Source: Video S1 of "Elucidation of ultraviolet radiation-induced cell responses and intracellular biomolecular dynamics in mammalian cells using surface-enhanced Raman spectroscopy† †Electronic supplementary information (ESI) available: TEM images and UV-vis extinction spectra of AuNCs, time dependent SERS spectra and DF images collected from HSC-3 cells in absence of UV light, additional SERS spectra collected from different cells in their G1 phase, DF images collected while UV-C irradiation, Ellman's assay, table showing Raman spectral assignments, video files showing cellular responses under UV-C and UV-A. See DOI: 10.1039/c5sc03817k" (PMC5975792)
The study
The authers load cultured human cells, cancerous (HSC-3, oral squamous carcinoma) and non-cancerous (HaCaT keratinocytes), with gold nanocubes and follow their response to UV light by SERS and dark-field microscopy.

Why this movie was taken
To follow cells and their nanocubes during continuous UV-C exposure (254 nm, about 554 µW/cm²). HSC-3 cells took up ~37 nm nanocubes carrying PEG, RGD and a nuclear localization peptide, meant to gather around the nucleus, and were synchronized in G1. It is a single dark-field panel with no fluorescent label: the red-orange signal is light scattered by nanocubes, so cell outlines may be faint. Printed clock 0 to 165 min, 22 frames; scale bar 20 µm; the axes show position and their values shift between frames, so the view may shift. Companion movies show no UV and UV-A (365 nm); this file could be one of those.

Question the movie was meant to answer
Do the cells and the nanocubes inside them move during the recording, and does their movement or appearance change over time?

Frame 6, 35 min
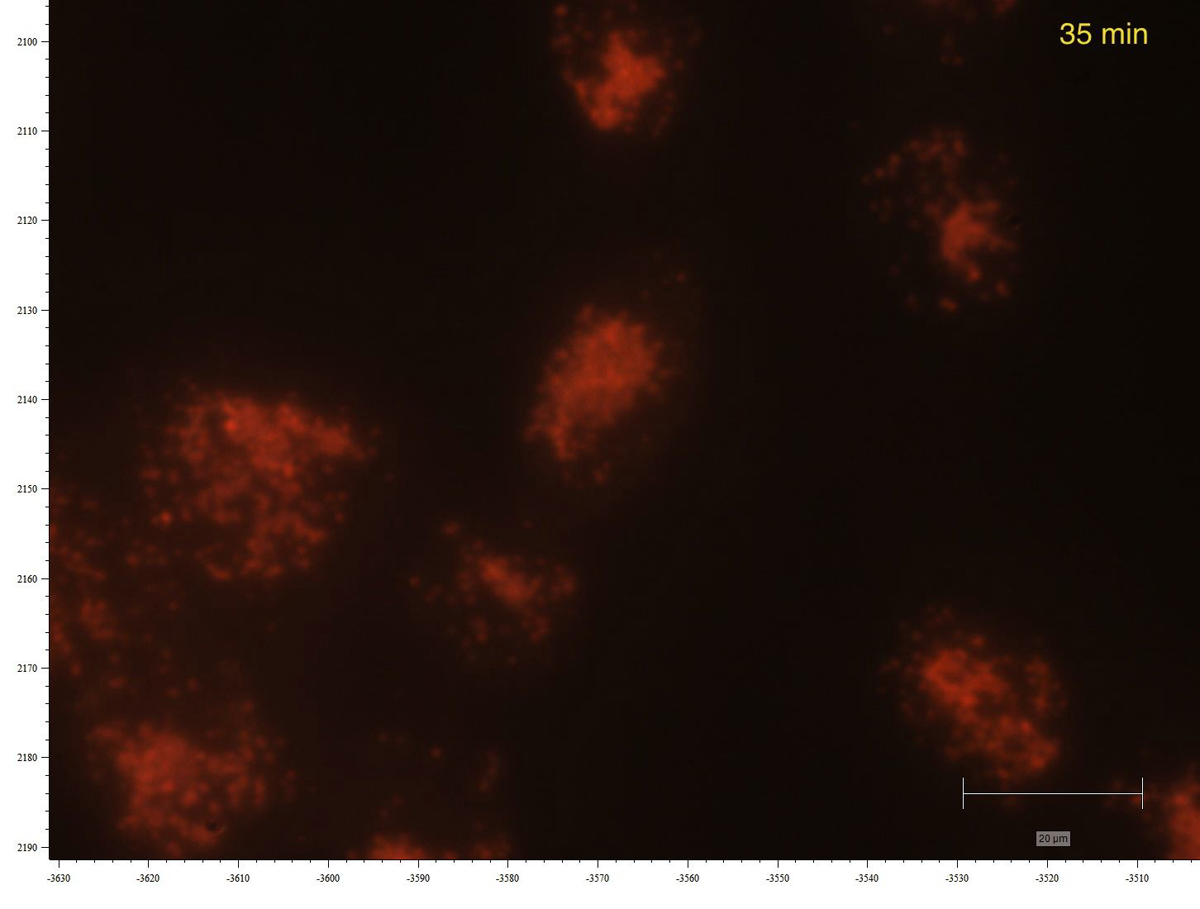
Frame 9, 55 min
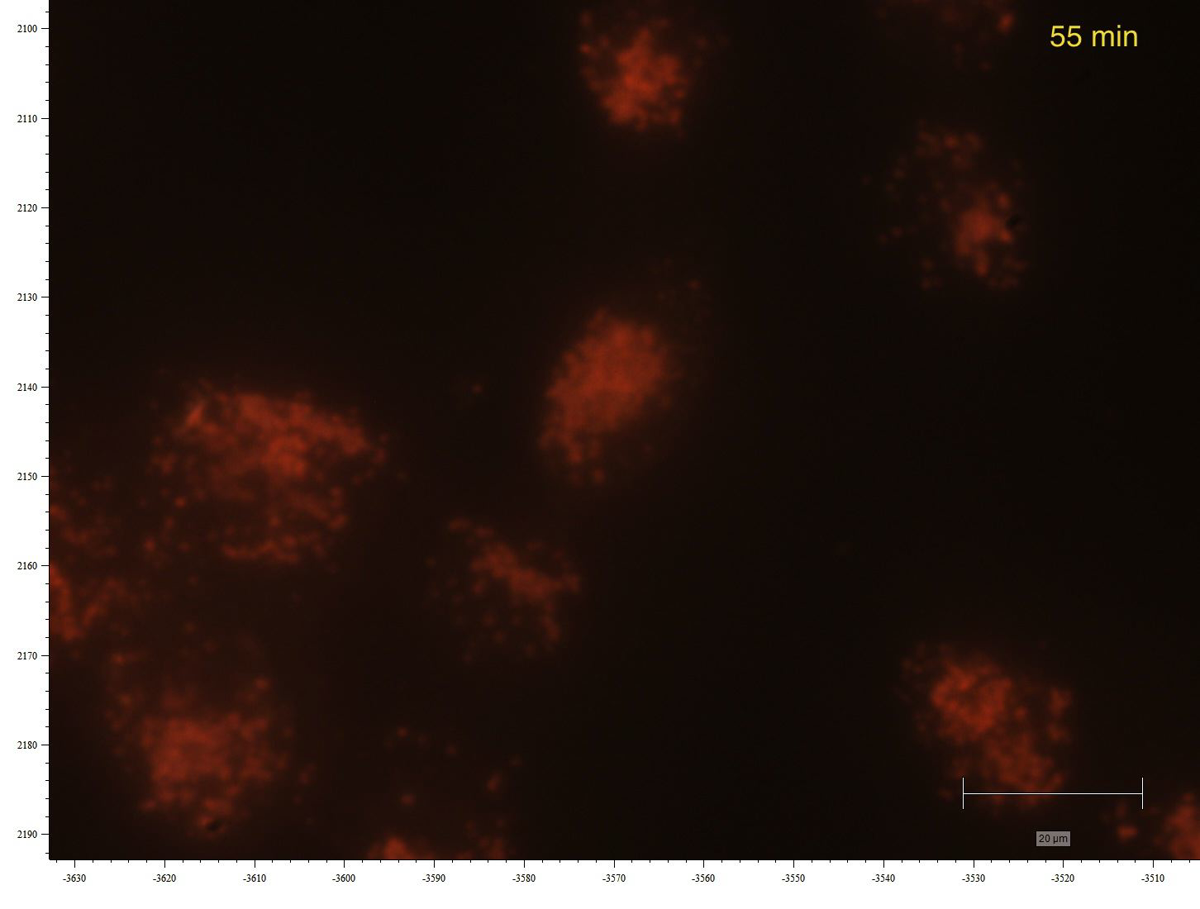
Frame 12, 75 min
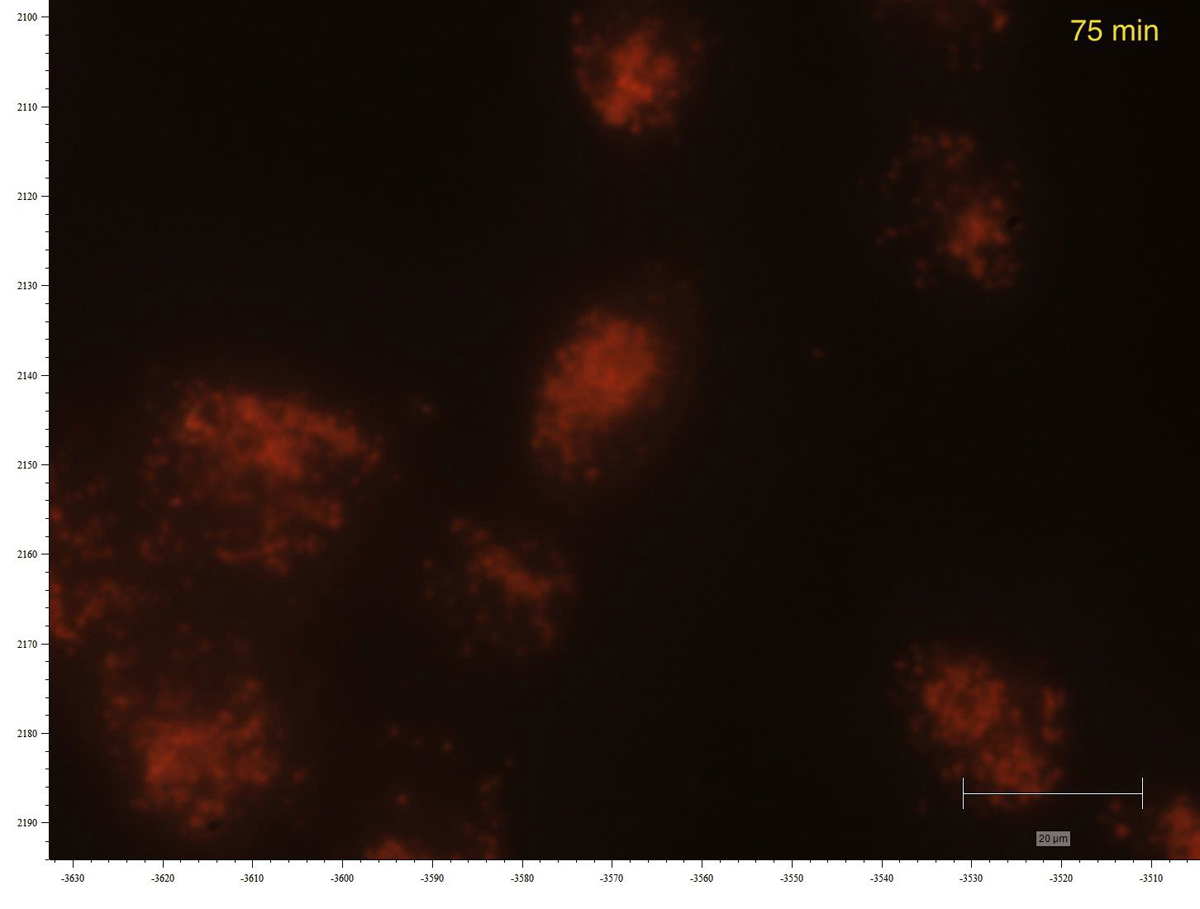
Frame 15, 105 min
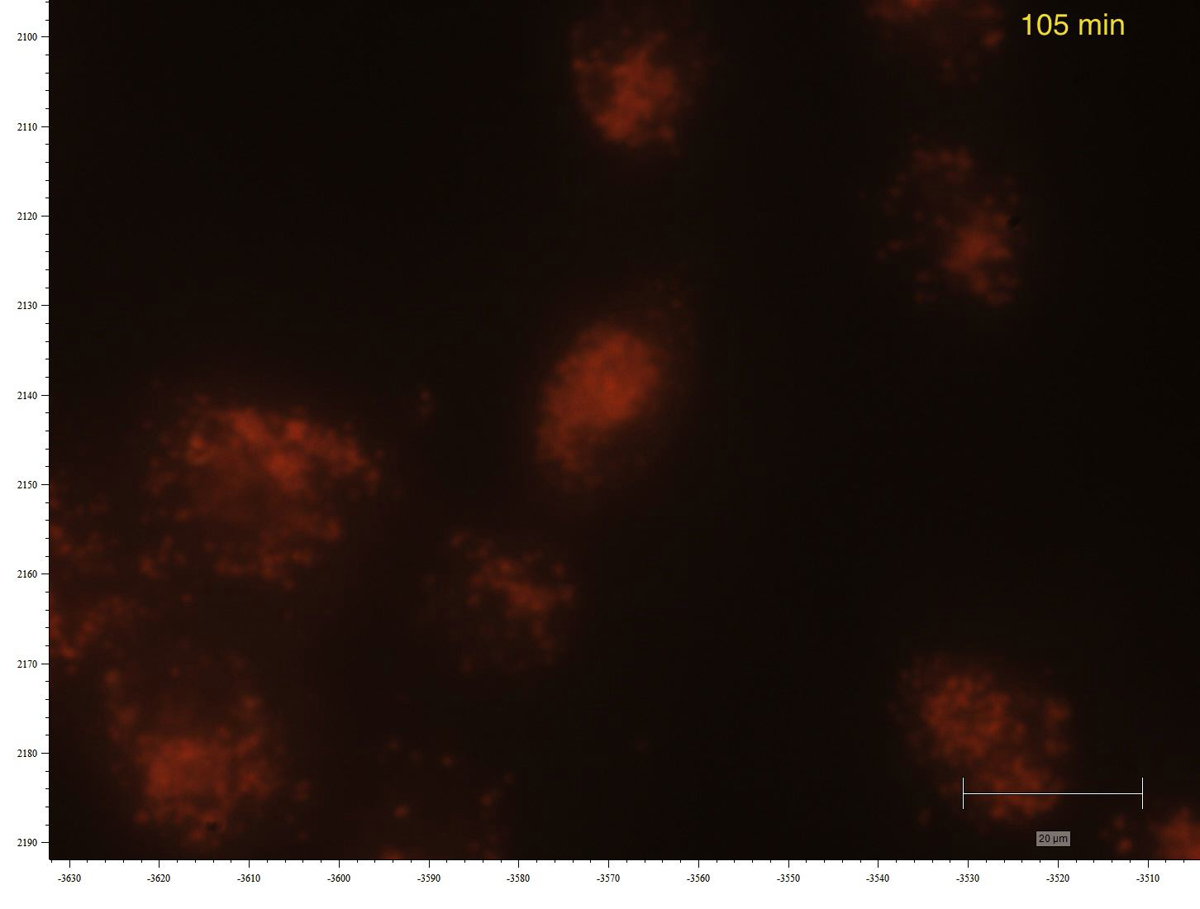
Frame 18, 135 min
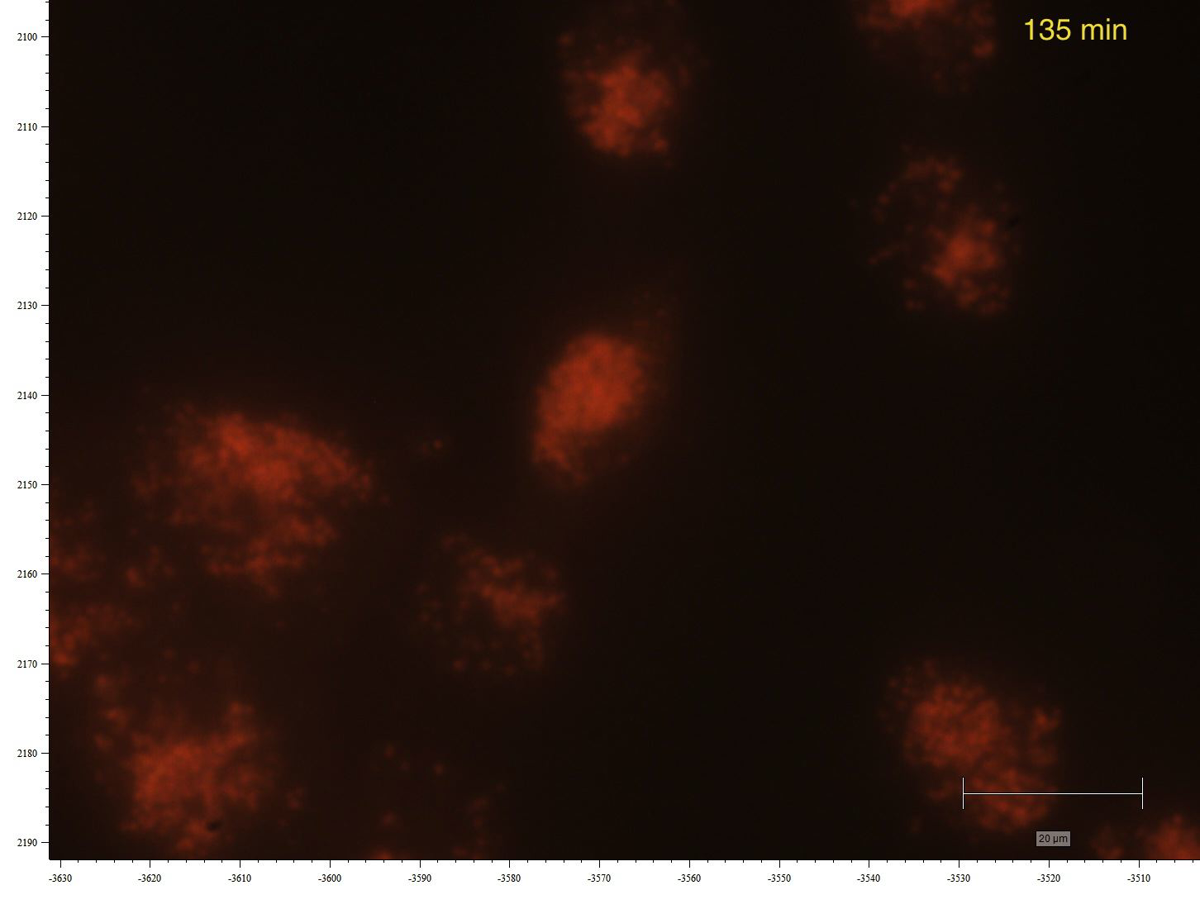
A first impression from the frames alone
Near-synchronous and lasting arrest of crawling and cargo transport, without visible breakup. Seen: until frame 6 (35 min) spacing and cargo patterns change between frames. After frame 8 (50 min) the same band, arc, bar and knot persist in each cell to 165 min, with little change in spacing once the shared view shift is removed. Known: crawling and vesicle transport use different motors, but both need ATP and an intact cytoskeleton. Inference: cells that behaved independently stop within about 15 min of each other, which points to a shared collapse of energy or cytoskeletal function, or death in place. Independent pauses or blocked transcription alone explain it less well. The missing treatment label prevents assigning UV-C as the cause.

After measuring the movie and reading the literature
UV-C light freezes cells and their cargo
Under continuous short-wave UV light, the cancer cells in one movie stopped crawling and stopped reshuffling their gold-filled cargo somewhere between about 20 and 50 minutes and did not restart; the paper already reports this.

The cells do stop. Five of five clouds that could be measured throughout change from moving to still. Until 35 minutes the cells shift by micrometres relative to one another and their nanocube clouds are reshuffled so fully that one frame barely predicts the next (correlation 0.19-0.54). From 50 minutes correlation is 0.78-0.97, and spacing changes at about 0.02 instead of 0.2-0.75 µm/min. Two further clouds, cut by the frame edge early, are also still late. Blur and sharpness checks leave the step in place.

The timing claim must be loosened. The central cloud is already quiet at 35-40 minutes while four others still change at 40-50, and nothing was recorded between 20 and 35. The spread is bounded at about 30 minutes, not 15. Nor is the freeze perfect: patches creep 0.2-0.9 µm over the last 110 minutes, and correlation across that span falls to 0.49-0.74.

The treatment can be assigned: the cells are those of Fig. 1, labelled 254 nm, and the companion movies match the no-UV and UV-A figures. The same automatic measurement finds arrest in neither control, to 280 and 80 minutes, although the UV-A movie offers only one to three patches per interval and a few control values reach 0.75. There is one UV-C movie.

The cause at cell level is untested, since no energy, cytoskeleton or membrane reporter was used. My inference is general failure under a very large dose, nominally 1.3 J/cm² by 40 minutes, over 100 times a dose that kills most HaCaT cells. Against this, HSC-3 cells given five minutes of the same lamp reportedly looked healthy at three hours, so lethality and rapid freezing are not the same thing. UV-irradiated cells in another study lost internal motion and movement with actin loss and unchanged outline. The authors propose freed protein thiols sticking to nanocubes, which does not by itself explain why crawling stops.

"Without visible breakup" holds only for this dim field; wider UV-C fields show rounding and pale blebs.

The finding is not new. The paper states that after about 40 minutes of UV-C both cellular and nanocube motion were completely arrested, citing this video, and that controls kept moving. What is added is measurement. By eye, the frame stamped 20 minutes appears as 30 minutes in Fig. 1, so absolute onset is uncertain by 5-10 minutes.

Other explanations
1. Authors' mechanism: UV-C breaks protein disulfides and freed thiols bind the nanocubes, locking transport. For: the S-S/C-S ratio falls after about 40 min. Against: does not by itself explain why whole-cell crawling stops; the ratio could follow death. About 20% as main cause; contribution possible. Not separable here.
2. ATP loss through DNA damage/PARP: fits both stopping together; untested. One version of the favoured explanation.
3. Lamp heat, cooling, medium or CO2 rather than UV-C photons: cells without UV move to 280 min and under a UV-A lamp of comparable irradiance (714 µW/cm²) to 80 min. About 10%; temperature was not recorded for these movies.
4. Imaging artefact: blur control and flat sharpness argue against it; frames are not copies (mean difference 2.4-4.1 after 50 min, with shifting views). The dimming at 20-35 min is unexplained. Under 3%.
5. Coincidental pauses: 5 of 5 clouds for 110 min, not seen in controls. Under 1%.
6. Transcription block alone: expected over hours (established knowledge). Under 3%.

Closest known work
Nearest: PMC5975792 (source, opened). Same movie, same claim, same controls. Left as new: only the numbers and the bound of about 30 min on stall spread.
PMC6458150 (opened): continuous 350-400 nm UV lowers intracellular moving mass within about 10 min to a stable low state; dying cells lack intracellular and macroscopic movement up to 20 h, with F-actin loss, membrane permeability, low mitochondrial potential, no caspase-3/7 and no shape change. Same: lasting arrest in place. Differs: longer wavelength, label-free nanoscale motion, and a motion burst asynchronous between cells.
PMC8040403 (opened): 40-80 J/m² of 254 nm lowers HaCaT survival and day-3 scratch closure. Differs: low dose, days, no cargo.
PMC3407799 (opened): hydrogen peroxide or azide inhibits axonal transport within about an hour. Differs: neurons, no UV.
PMC6032280 (opened): UV-A transiently disturbs migration of dysplastic keratinocytes. Differs: UV-A, no cargo arrest.
Other search hits: titles and openings only.

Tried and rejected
Blur, defocus and repeated frames as explanations: rejected. First tracking pass for lower-right and lower-left: rejected, redone with overlays masked. Whole-field segmentation: merged with the axis border, not used. Stall spread of 15 min or less: withdrawn, since the central cloud was already quiet at 35-40. Order of stalling: not claimed. Late creep as renewed transport: not supported, under 1 µm over 110 min.

